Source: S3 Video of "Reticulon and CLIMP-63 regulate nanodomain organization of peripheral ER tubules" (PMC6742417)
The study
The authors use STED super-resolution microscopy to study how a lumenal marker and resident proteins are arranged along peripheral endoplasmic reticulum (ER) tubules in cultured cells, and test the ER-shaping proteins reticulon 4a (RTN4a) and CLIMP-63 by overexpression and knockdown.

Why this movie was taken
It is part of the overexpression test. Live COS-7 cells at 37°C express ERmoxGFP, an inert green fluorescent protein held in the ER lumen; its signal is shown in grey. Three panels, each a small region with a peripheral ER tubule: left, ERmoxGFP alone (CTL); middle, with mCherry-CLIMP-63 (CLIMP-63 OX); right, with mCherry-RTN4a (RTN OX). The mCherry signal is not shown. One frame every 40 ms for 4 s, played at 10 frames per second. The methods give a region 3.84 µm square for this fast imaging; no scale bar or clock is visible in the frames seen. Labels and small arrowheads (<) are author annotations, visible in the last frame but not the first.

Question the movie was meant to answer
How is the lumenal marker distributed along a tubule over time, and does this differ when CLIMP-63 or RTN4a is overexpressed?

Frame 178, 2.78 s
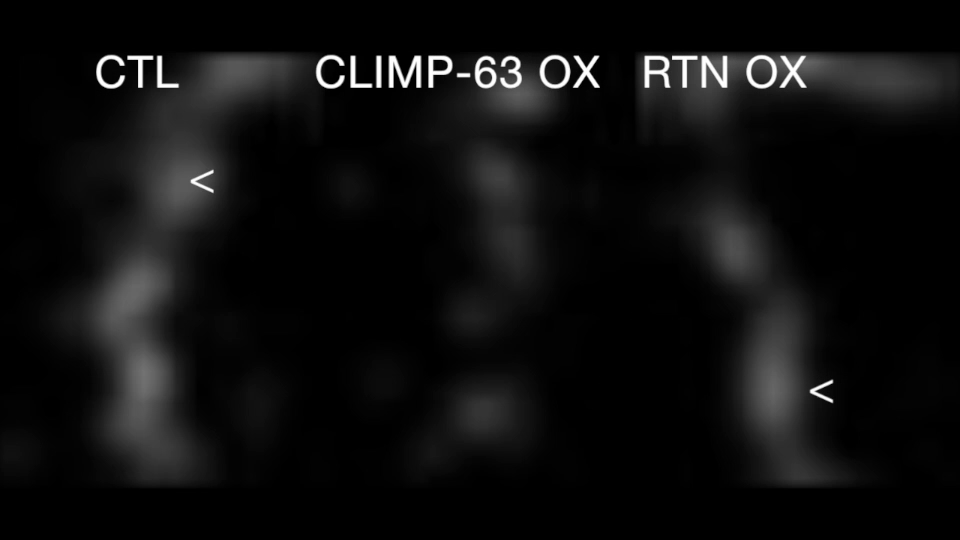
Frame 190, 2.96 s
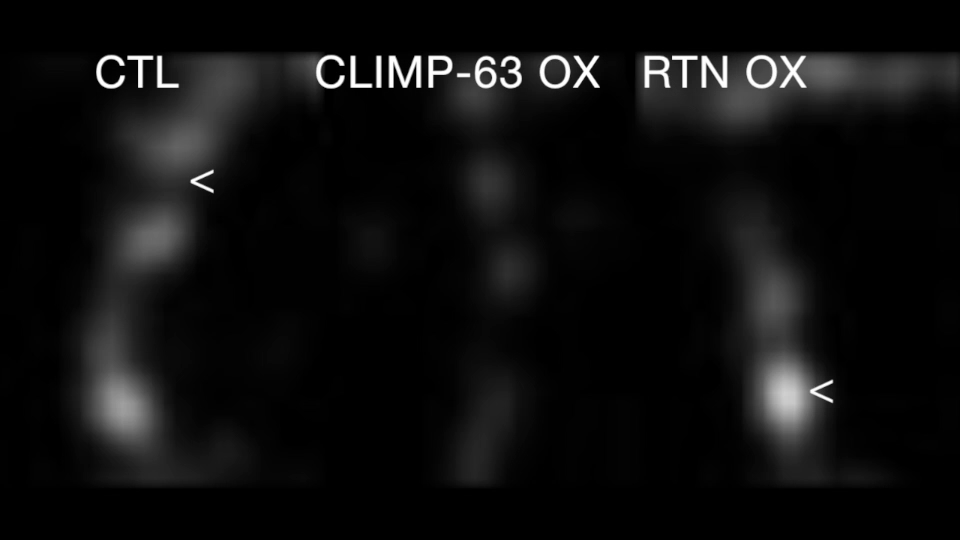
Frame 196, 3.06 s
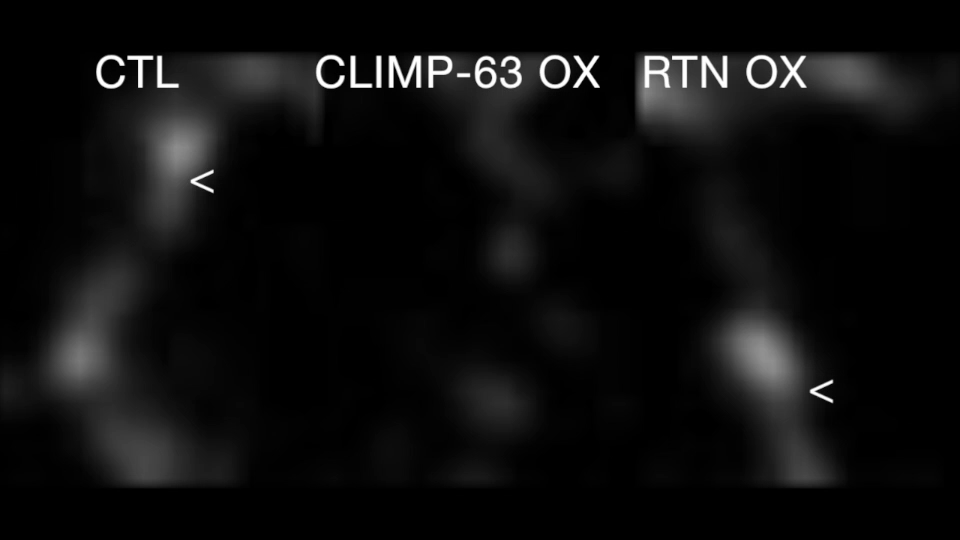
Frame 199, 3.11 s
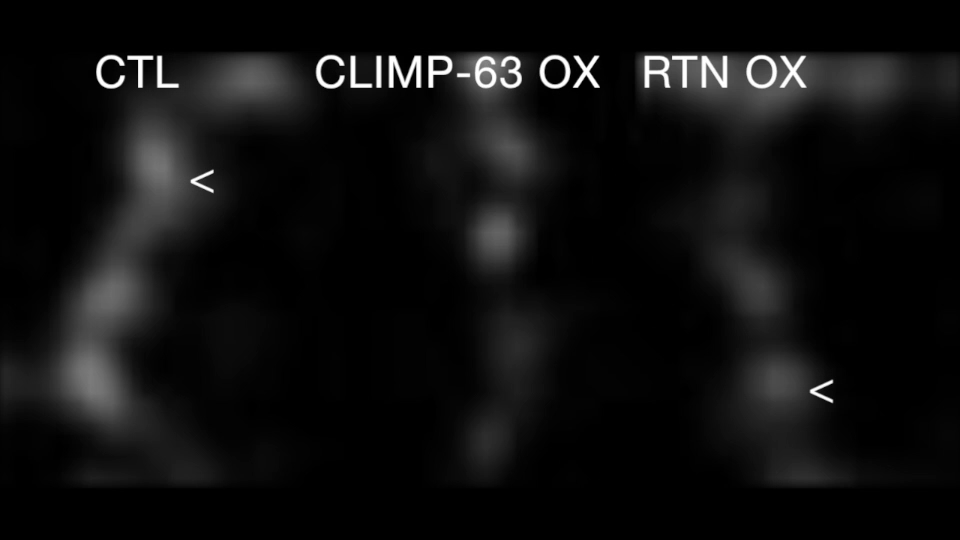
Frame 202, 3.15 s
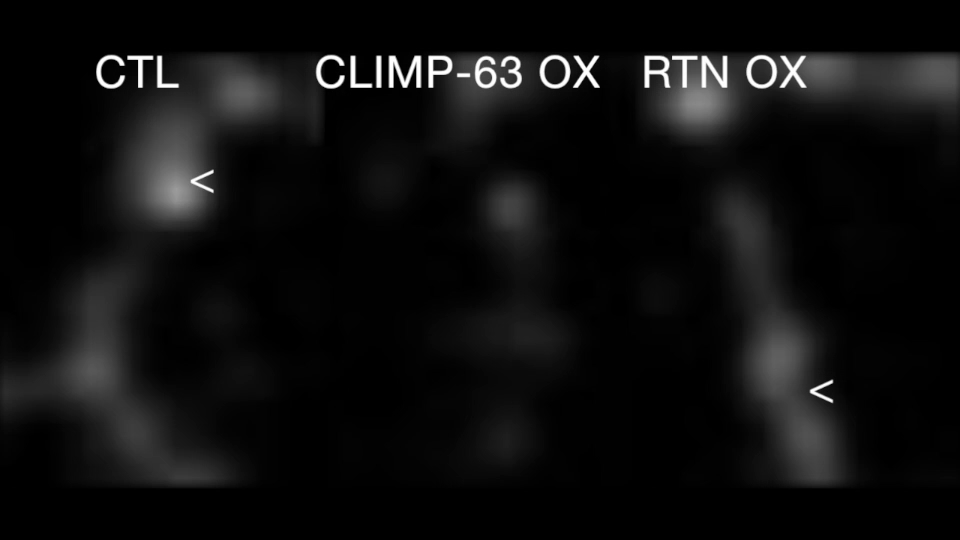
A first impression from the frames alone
A low lumenal pool and outward kinks appear where a side arm later joins, and a compact pool remains there after the arm leaves. Seen: the control tubule keeps a recurring low pool through much of the movie (e.g. 2.05, 2.51, 2.85, 2.96 s). It kinks outward somewhat above that place at 2.40 s, and again at 2.78 s with a faint leftward stub. From about 3.01 s a side arm is visible near the low pool. After the arm disappears, just after 3.65 s, a compact pool sits there again (3.76-3.87 s). The notes treat the favoured site and the side arm as separate matters. Inference: a locally wider, less curved stretch could be where junctions preferentially form, or could be left by an earlier junction. The early kinks could mean the arm was already pulling from just outside the focal plane. Coincidence along one short tubule remains possible.

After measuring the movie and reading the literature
Side tubule briefly meets and shifts ER tubule
In one control tubule of six examined, a side tubule appears for about half a second at a spot where lumenal marker often gathers, the tubule shifts about 0.1 micrometre towards it and then returns; a single event cannot show that such spots attract junctions.

The test that this idea needs, whether junctions form at lumenal pools more often than at matched random sites, cannot be run here: there is one sustained side-arm episode, on one of six tubules. So the interpretation stays open and I rate it unlikely.

What is seen is real. The control tubule has two places where lumenal marker repeatedly gathers. The authors arrow the upper one, but their Fig 6A profile plots both. The lower pool is intermittent, holding the brightest point of the lower half in 40 to 100% of images depending on the period.

In 14 consecutive distinct images (k64-77, about 0.56 s at 40 ms) an arm enters from the left at this level, brighter than anything in that flank earlier. The tubule shifts towards it and comes back. Because arm light could mislead a centre-line trace, I checked the far edge: it also moves, by 28 px (roughly 0.08 µm) at the contact and by almost nothing 80 px higher. Contact is the natural reading, but the RTN OX tubule wanders nearly as far without an arm, so a pull is inferred. Fusion is untested, with a lumen marker in one plane.

The remaining claims are weaker. The 2.40 s kink is the sharpest before the arm, but lasts one image and lies about 0.33 µm above the contact. The 2.78 s kink is unexceptional and its stub is no brighter than noise. After the arm leaves, a compact pool shows in three of eight images and the pool is less concentrated than before.

For a special site: the position match, and a pool most concentrated just before contact, in a window chosen afterwards. Against: a 14 to 35% chance match with two pools on so short a tubule, a nearly equal concentration at the movie's start without an arm, and no sustained arm on the other five tubules.

A passing neighbour is the likelier source. Fig 6A's wider view shows a tubule just outside the ROI's lower-left corner, though I could not register it to the movie. In S4 a neighbour is directly seen alongside the siCLIMP-63 tubule, apparently bridging to it in one image near the arrowed pool; that fits either reading. Outgrowth and retraction remains possible, since the arm's outer end appears last.

Such events belong to a known class: tubules that grow, fuse, withdraw and slide (PMC11494354; PMC5021524), with overlap a recognised confounder (PMC8355327). What is left as new is a single contact, unremarked in the source, at an already plotted pool.

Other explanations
(1) The low pool marks a site that favours junctions: 10%. The test it needs, junctions at pools versus length-matched random sites over many tubules, cannot be run here (n=1). For: position within about 15 px (45 nm); pool-to-neighbour ratio highest (1.72) in the eight images before the arm, a window chosen afterwards; a one-image bridge near the arrowed pool in siCLIMP-63. Against: chance match 14-35%; an equally strong ratio at the start (1.51) with no arm; no sustained arm at the upper pool or on the other 5 tubules; ratio falls to 1.23 afterwards.
(2) A new tubule is drawn out of this one and retracts: 15%. For: outward fall-off at k64, and recession from the panel edge first at k77. Against: only one or two images at each end; the shift alone could give part of the gradient.
(3) Unconnected tubule crossing at another depth: 13%. For: lumen marker only, single plane, upper half apparently detached at k74; similar spontaneous shift in RTN OX. Against: shift timed to and centred on the arm, with return.
(4) Crop-edge, noise or compression artefact: under 2%. Against: 14 consecutive images, moving and curved.
(5) Early kinks as an out-of-focus arm already pulling, a separate question: about 8%. Against: single images, 60-110 px from the contact, similar kinks at k14-49, no displacement at the arm level before k62-64.

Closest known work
Nearest: PMC11494354 (opened at passages): COS-7 ER in which new tubules branch, grow, fuse with or withdraw from existing ones and junctions slide; spawning is modelled as random. Same class of event; its montage is 0.6 s per frame and the passages do not concern lumenal pools.
PMC6742417 (source, opened): same tubule and pools; no arm described.
PMC5021524 (opened at passages): tubules continuously form, retract and slide; junctions made by ATL and occupied by Lnp.
PMC8355327 (opened at passages): transverse tubule motion; warns that apparent branch points may be overlaps at different depths.
PMC5705721 (opened at passages): tubules fluctuate sideways under tension, which covers ordinary kinks.
PMC6314542 (opened at passages): STED lumen signal roughly scales with lumen thickness; no pool-to-junction link in the passages read.
PMC6588657, PMC12312388, PMC11643642: listings only.
Left as new: one 0.56 s side-tubule contact at a plotted lumenal pool. I found no paper asking whether pools predict junction sites.

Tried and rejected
Stub at 2.78 s: level with noise blobs. Early kinks as one progressive pull: no shift at the arm level until k62-64. Axis shift as mere bias from arm light: rejected, the far edge also moves 28 px. Shift as proof of pulling: rejected, RTN OX moves 32 px without an arm. Arms in the other tubules: first pass was contaminated by the arrowheads; repeated with the labels masked, longest runs are CTL left 14 images (the known arm, so the test finds it), siCLIMP-63 left 11 (a neighbouring tubule), siCTL 6 (dim tubule, high background) and at most 4 elsewhere. Pool as a bleaching effect: early brightness falls, position holds. Arm direction from x-profiles: undecided. Numerical registration of Fig 6A: not possible, figures are not in the sandbox. One script failed and was rerun.

